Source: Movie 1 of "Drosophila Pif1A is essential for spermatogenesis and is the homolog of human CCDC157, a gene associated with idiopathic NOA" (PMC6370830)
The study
The authors made a CRISPR/Cas9 mutant of Pif1A, the fly homolog of human CCDC157, and examined the stages of sperm formation in mutant and control testes.

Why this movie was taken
It is the control (wild-type) half of a pair, with Movie 2 showing the Pif1A mutant. It is cited for the individualization complexes (ICs), groups of actin cones that form around the 64 spermatid nuclei of a cyst. A testis from a 3-day-old adult male was dissected in Schneider's medium and viewed live on a Nikon Eclipse 80i fluorescence microscope with a 20x objective. Single greyscale panel. The marker is not stated for this movie; an actin-GFP line is in the stock list, so the signal is probably GFP-labelled actin, but this is unsure. The caption says only "Movie 1" and the frames carry no labels, clock or scale bar. Acquisition is given as 29.97 frames per second; the real time covered by this file is unknown.

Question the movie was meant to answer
What do the labelled actin structures do over time in a live control testis?

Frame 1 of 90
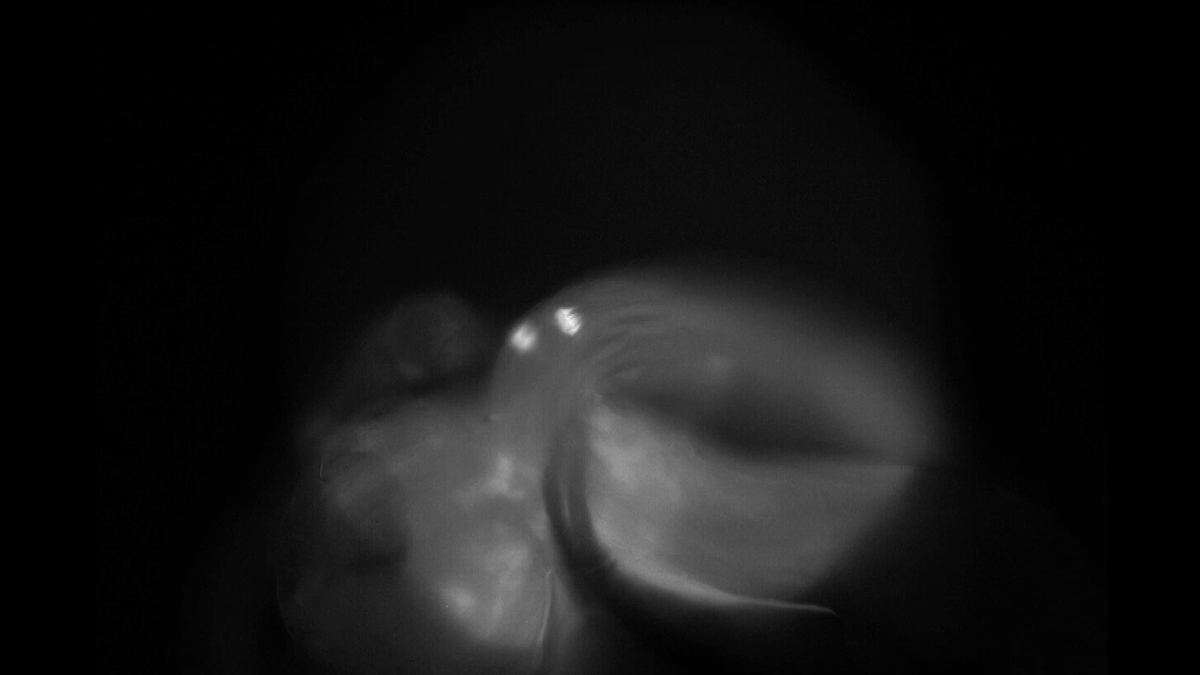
The system is a coiled *Drosophila* testis, a muscle-sheathed tube in which each cyst's 64 sister spermatids mature together. They elongate as a syncytium, still joined by cytoplasmic bridges, with nuclei toward the basal end and tails running up the tube. From other work, an actin cone assembles on each nucleus, and the 64 cones then travel together down the axonemes as an individualization complex (IC). The cones push surplus cytoplasm ahead of them into a cystic bulge and leave each sperm in its own membrane. Travel needs actin dynamics and mainly the parallel bundles at the cones' rear, while the dense front meshwork, built with myosin VI, keeps cytoplasm out (PMC8950383, PMC3154908).

Here, two compact, strongly labelled clusters lie side by side at the outer edge of the bend. The sharper one resolves into parallel streaks, as grouped cones would, and the softer one shows two or three coarser bars, so they are probably ICs from two neighbouring cysts, with the marker likely actin-GFP. The sharper is broader across its bundle than along it, as expected of cones kept abreast. Fine striations along the bend suggest elongated spermatid bundles. One frame cannot tell whether the cones are still on the nuclei or already travelling.

The test is whether they advance along the tails relative to the surrounding bundles. Known IC travel takes hours, so fast shifts shared with other tube contents would instead suggest sheath contraction or drift.

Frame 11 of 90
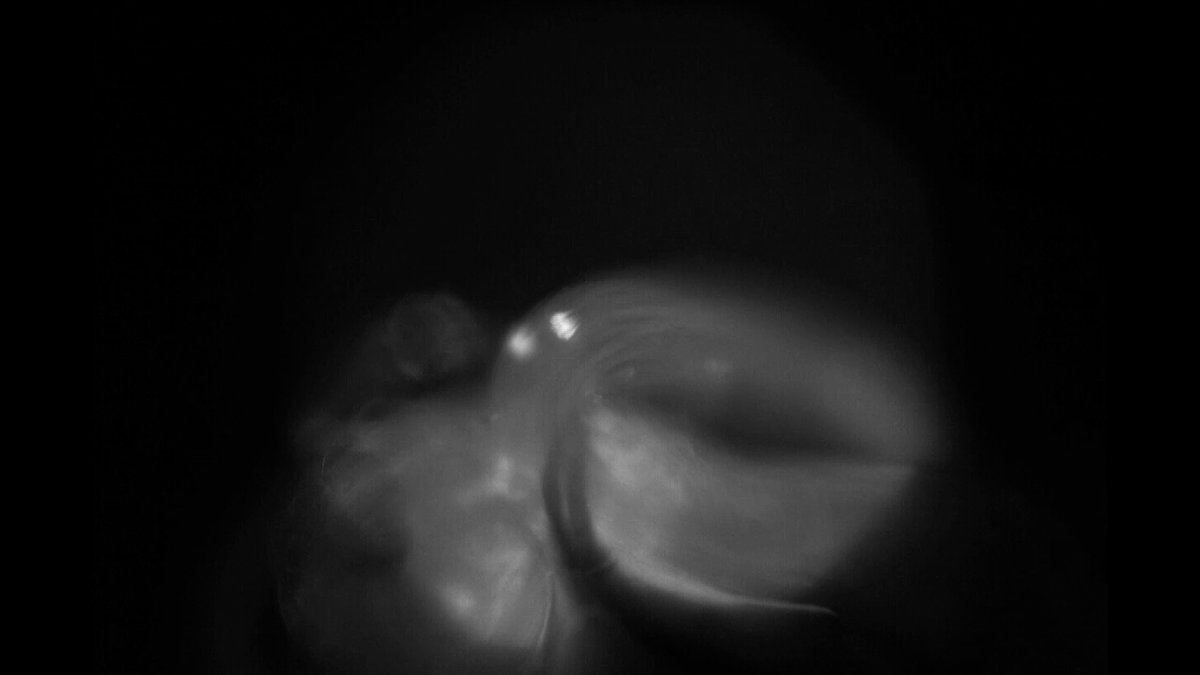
The tube's contents slide around the bend and carry both presumed ICs with them. Each cluster moves the same way by about a quarter or a fifth of a cluster's breadth, mostly between frames 8 and 11. Fine texture in the neighbouring inner limb of the coil slides along its own axis at the same time, by up to about two-thirds as much, and the small spot beside the striations moves along the bend too. The thread at the inner bend, the speck on the outer edge and the far tube tip shift far less, so the organ as a whole is not drifting this much. A shared slide of the bundles is therefore a likelier main cause than cone travel, which could still account for the remainder.

The sharper cluster stays compact, with its streaks tapering away from the direction of movement. In other work, travelling cones have a dense, broad front and a narrower rear, so this orientation fits. The softer cluster briefly resolves into two parallel bars around frame 8, aligned with the path, then blurs while its neighbour stays sharp, so it has changed depth rather than lost actin. Without a clock, speed cannot be judged.

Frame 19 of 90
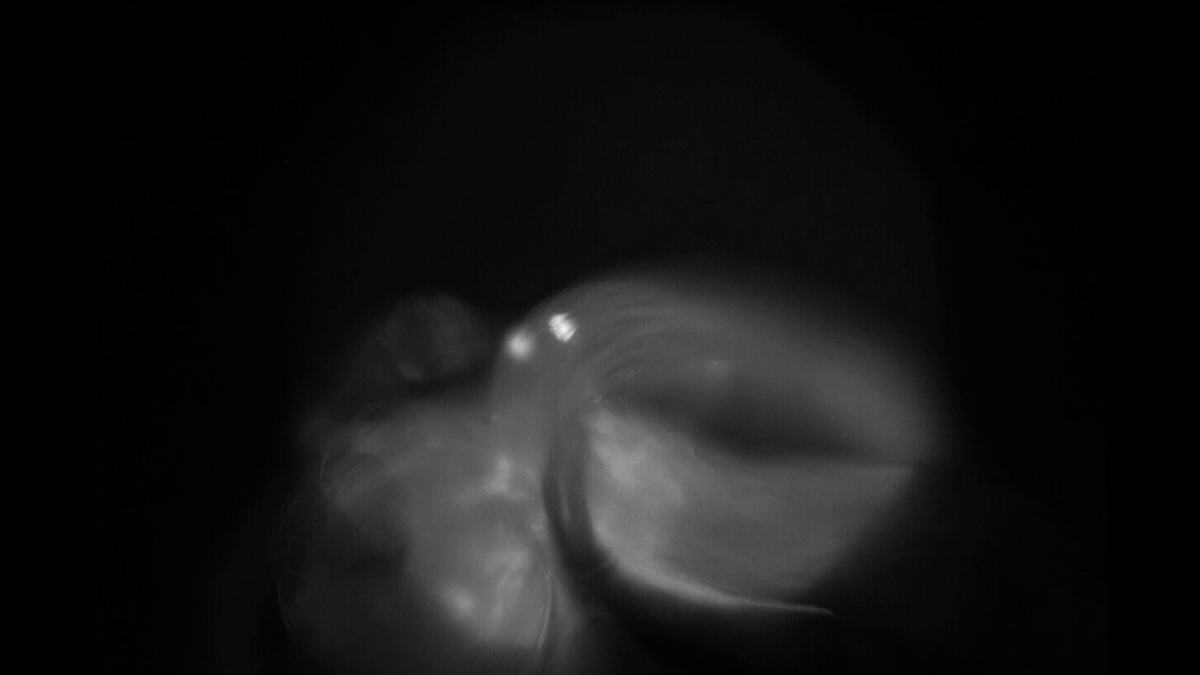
The contents of the tube shuttle back and forth, and the two presumed ICs ride with them. After a small further advance to frame 13, both slip back together by a little under a tenth of a cluster's breadth, recover it within two or three frames, and end only slightly further around the bend. Texture in the inner limb of the coil reverses and recovers with them, while the outer-edge speck and the inner-bend thread do not follow. Cones travelling down axonemes are not expected to retreat in step in two separate cysts, so this to-and-fro is better explained by a brief sheath contraction sliding the bundles. Insect culture medium with nutrient supplements is known to provoke strong peristalsis of the testis muscle (PMC8689351), and this testis lies in such a medium, though the sheath itself is not seen contracting.

The sharper IC remains tightly packed, with its parallel streaks lying roughly along the path. No cones fall behind or scatter as the bundle is pushed about, which fits sister cones staying in register. The softer IC is out of focus, so its cone order cannot be judged here.

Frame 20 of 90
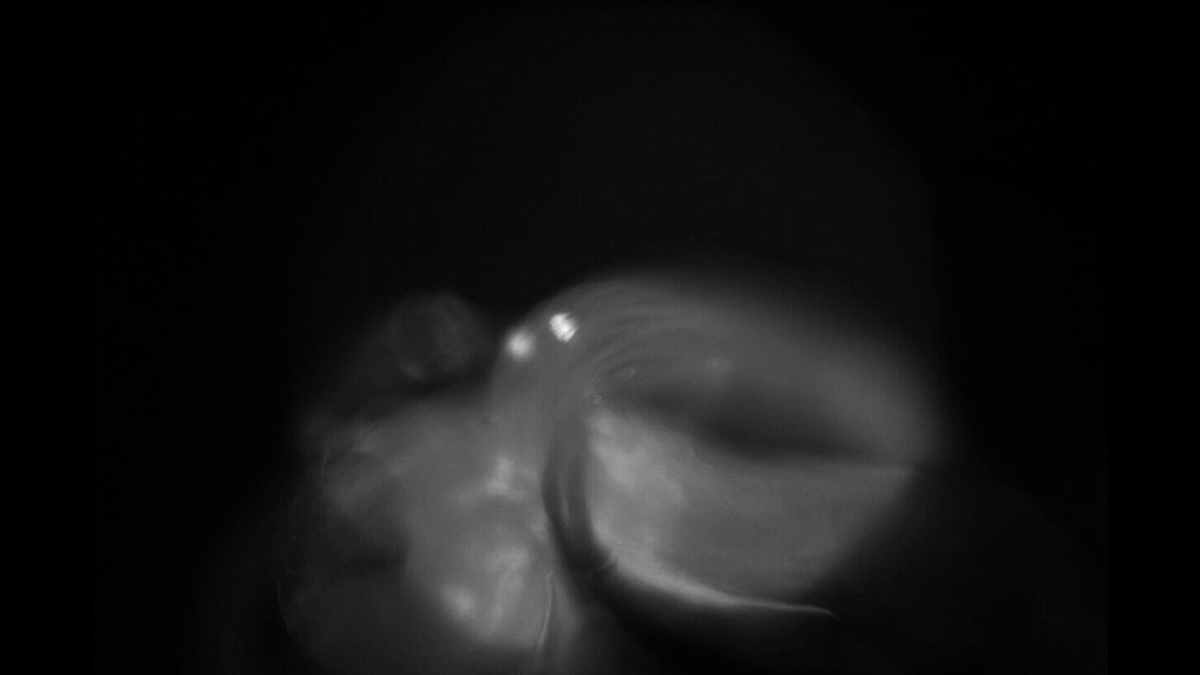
The two presumed ICs make no measurable advance over this single-frame step. Both shift by only about 1–2% of a cluster's breadth, and slightly backward. That alone says little about cone travel, because the last few frames have included much larger steps in both directions.

The main change is a brief brightening of the surrounding tissue, by up to about 5%, with hardly any change in the clusters themselves. Diffuse, out-of-focus light or a small depth change is likelier than a change in labelled actin. Spermatid-bundle striations along the inner bend look a little clearer while the speck at the outer edge softens, which fits a slight axial shift. The sharper IC's altered streak pattern is therefore not evidence of actin remodelling. Its cones remain tightly grouped, with none seen trailing. The softer IC stays blurred through this change, so its cyst probably lies at a different depth from its neighbour's.

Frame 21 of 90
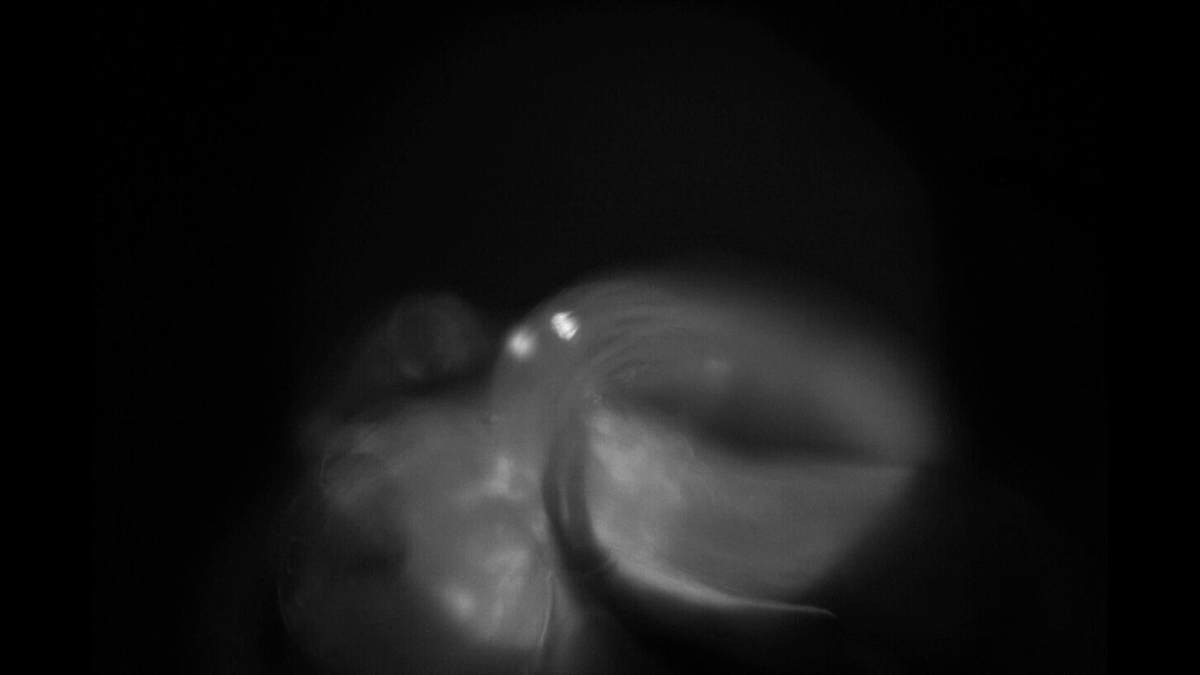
The tube's contents slip backward, carrying both presumed ICs the wrong way for cone travel. In this single step the sharper cluster retreats by about 8% of its breadth and the softer one by about 5%, opposite to their earlier direction. Texture in the inner limb of the coil slides back along its axis as well. The outer-edge speck and the inner-bend thread hardly move, so the slip belongs to the bundles inside the tube rather than to the whole organ.

Two separate cysts retreating together in one frame is not expected of cones that advance down their own axonemes. A shared mechanical push, probably contraction or relaxation of the muscle sheath, explains it better. It weakens the case for cone travel, although a slow advance could still lie beneath these swings. The sharper IC keeps its parallel streaks and no cones lag, showing that its sister cones stay grouped as the bundle is moved. The tissue brightening seen in the previous frame begins to fade, again without a matching change in the clusters.

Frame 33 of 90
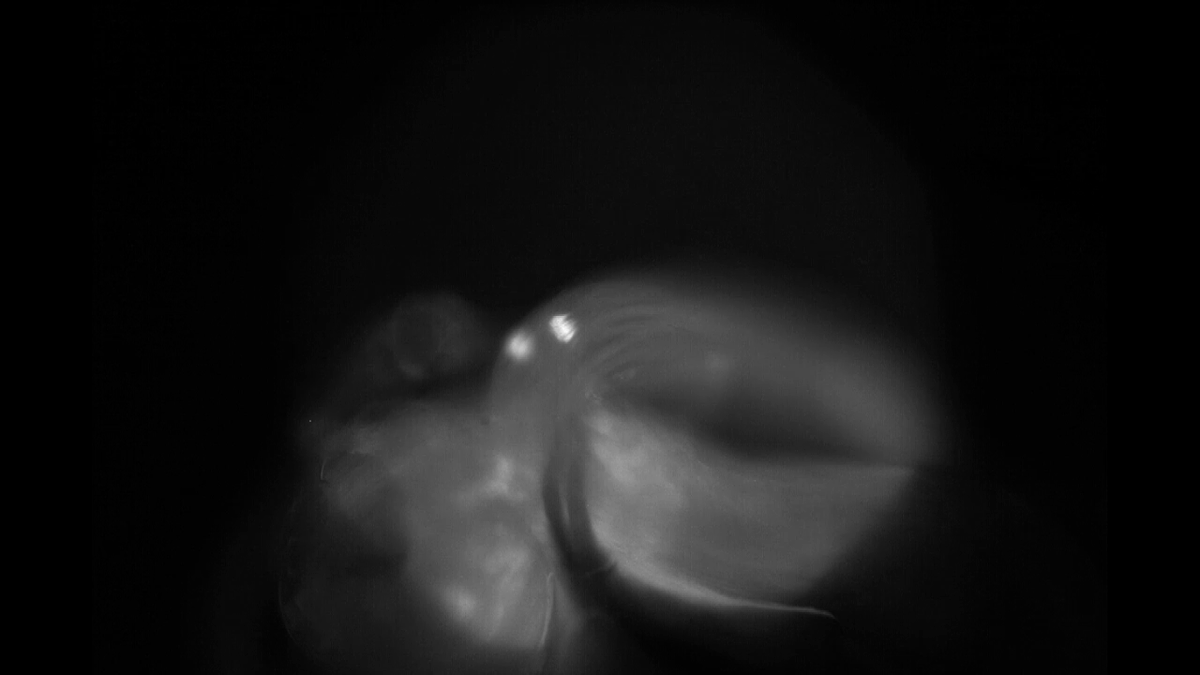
The bundles swing forward again and then rest, which mostly restores the presumed ICs to where they were before the last slip. Both clusters gain about a tenth of a cluster's breadth, all of it by frame 26, and then stay nearly level. The sharper one ends where it stood at frame 19 and the softer one only slightly beyond, so little net ground is gained. Texture in the inner limb of the coil also slides forward during the first part and then eases back, while the outer-edge speck and inner-bend thread shift only slightly.

This recovery looks like relaxation after a push rather than cone travel. The matched movement of two separate cysts favours a shared mechanical cause, because each IC should be moved by its own actin. Any advance of the cones under their own power must be small over this stretch. The sharper IC still shows close parallel streaks and no cones left behind, so coordination among sister spermatids appears intact. The softer IC remains too blurred to judge.

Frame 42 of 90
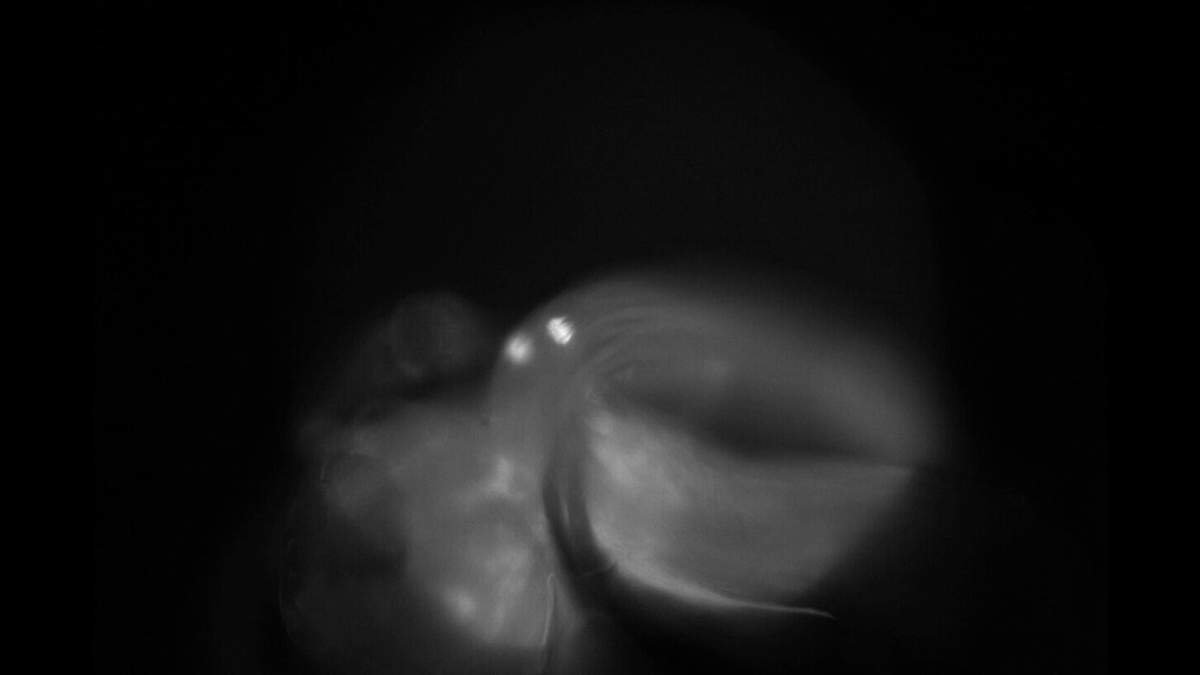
After a long pause, the contents of both limbs of the coil slide forward together and carry the presumed ICs with them. The clusters hold nearly still to frame 39, then move around the bend by about an eighth to a sixth of a cluster's breadth in two frames, and give back part of this in the next. Texture in the inner limb slides along its axis by a similar amount in the same two frames, while the outer-edge speck and the tissue beside the coil barely move. The step is therefore neither confined to the outer bend nor drift of the whole organ; it is a shared movement of what lies inside the tube.

A pause, a sudden matched step and an immediate partial return fit a sheath contraction sliding the bundles far better than two sets of cones advancing steadily. Uneven time between frames could make steady travel look stepped, but would not make it run backward.

The sharper IC's streaks change little, and its cones remain compact with no visible stragglers, so the step does not disturb their order.

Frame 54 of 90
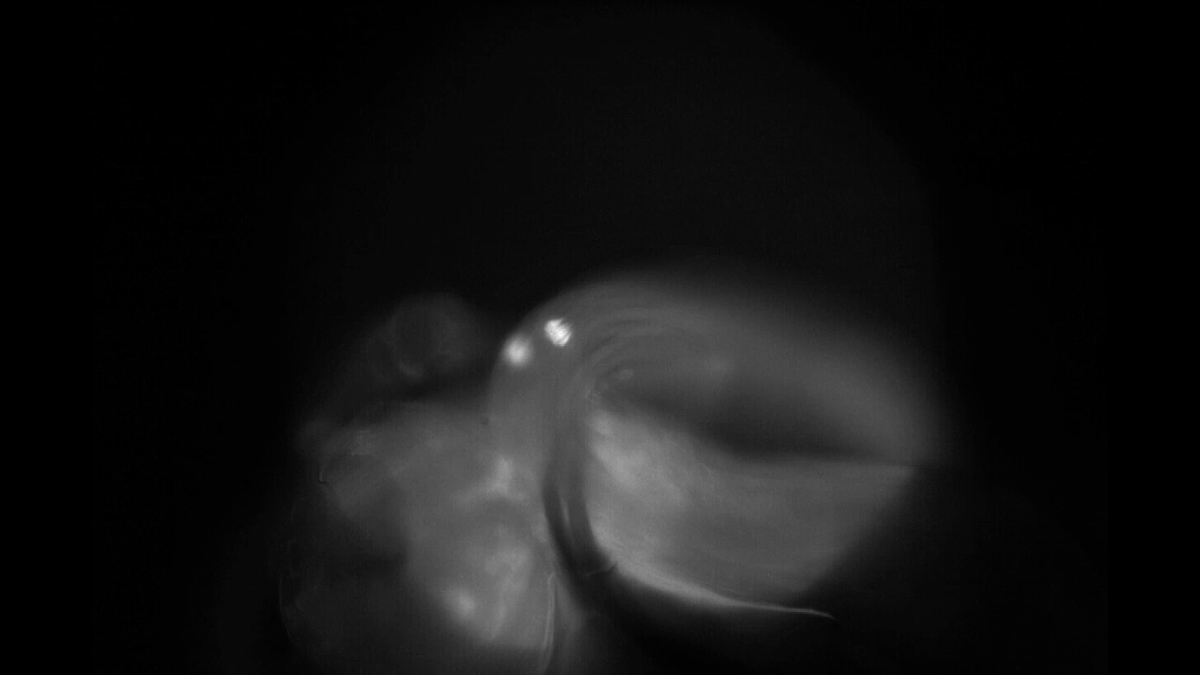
The bundles slip back, surge forward and pause, leaving both presumed ICs about a tenth of a cluster's breadth further around the bend. The retreat in the first step completes the return from the last push. A forward run of about a seventh of a breadth follows, to about frame 49, and then both hold nearly level. Texture in the inner limb of the coil makes the same sequence, sliding back and then forward by a similar distance. The outer-edge speck stays nearly in place, so the ICs do move relative to the tube wall, but largely along with other tube contents.

Each cluster follows its own stretch of the bend, the leading, softer one turning more toward the descending limb. Cones on curved axonemes would do this, but so would whole bundles sliding lengthwise. The forward shift does not fully relax, so some slow travel could be mixed in.

The sharper IC keeps its parallel streaks and sheds no cones, so its sister spermatids probably remain in step. Neither cluster shows a resolvable cystic bulge, leaving cytoplasm removal untested.

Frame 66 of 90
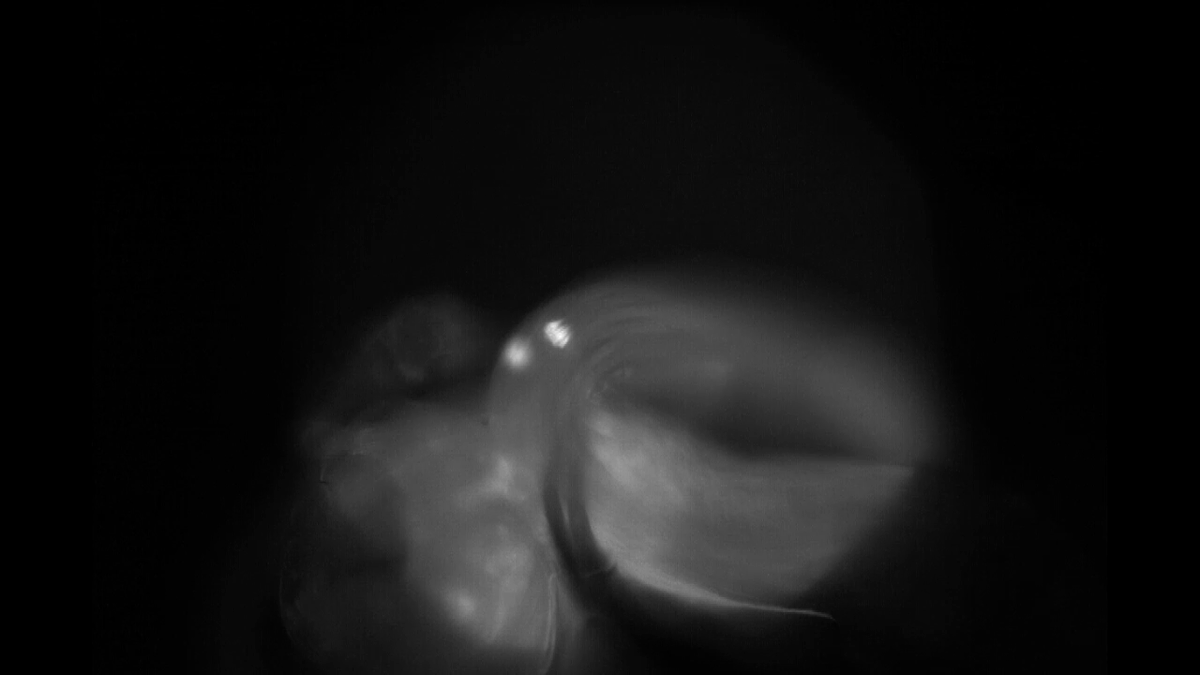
The presumed ICs swing back and forth with the tube's contents and gain little ground. Both advance to frame 56, fall back by frame 59, recover by frame 61 and slip again, each swing being about 4–9% of a cluster's breadth. They end only about 5% further on for the sharper one and 8% for the softer. Texture in the inner limb of the coil swings the same way at a smaller size, while the outer-edge speck hardly moves.

Repeated, matched reversals in two cysts again point to a shared push on the bundles, probably from the sheath, as the main source of visible movement. The small net gain is within the size of these swings, so this interval adds no clear support for cone travel.

The sharper IC's streaks, size and packing are essentially unchanged, with no cones left behind. If these cones are travelling, actin gain and loss within them must be roughly balanced, since they neither lengthen nor fade visibly. That turnover cannot be seen here.

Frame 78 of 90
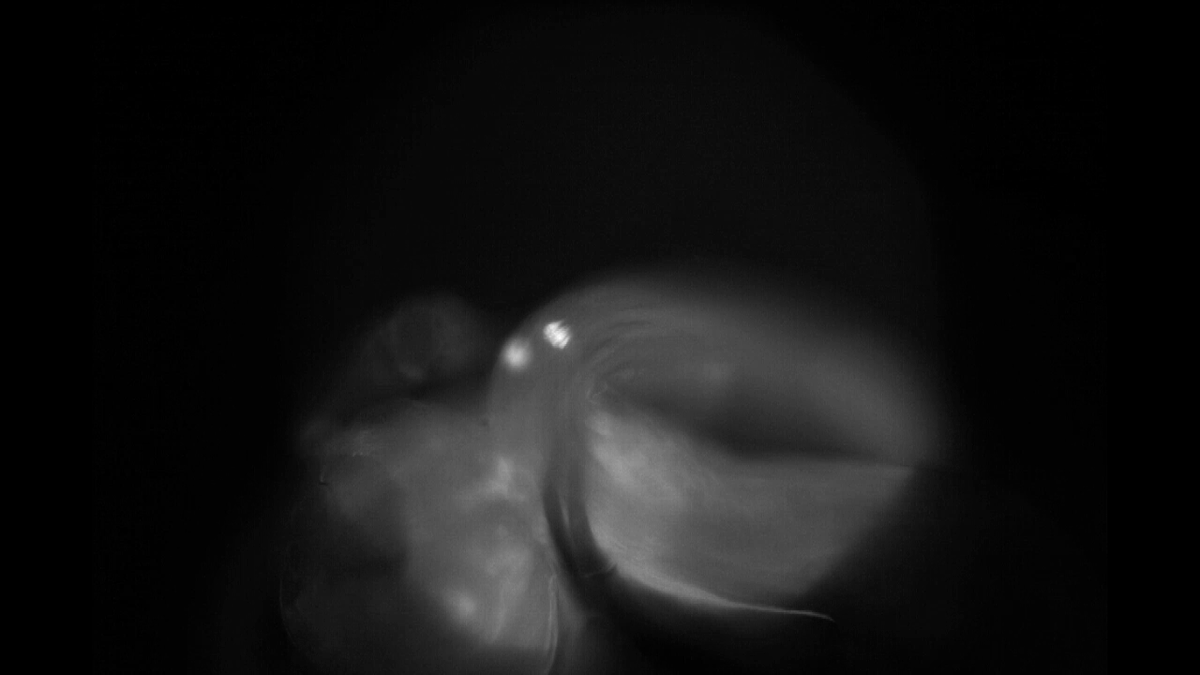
The forward drift of the presumed ICs almost ends, but the contents of the tube keep swinging. Both clusters jump forward by frame 68, fall back by about 5–9% of a cluster's breadth to frame 73, and recover by frame 75. The net gain is only about 4% of a breadth, with their spacing kept. Inner-limb texture falls back and recovers with them, and the outer-edge speck does not follow. A contraction of the sheath that moves the bundles and relaxes would produce this, and a net change this small cannot be credited to the cones.

In other work, the cones must cover a tail nearly 2 mm long (PMC4022466), and a live-imaging protocol samples individualization only every 5–10 minutes (PMC8689351). If the file plays in real time, about three seconds in all, the earlier shifts would be far too fast for that; a time-lapse would allow it. A dissected testis settling in medium would also drift one way and slow down.

The sharper IC's parallel streaks remain tightly packed, with no stragglers, so its sister cones still hold together.

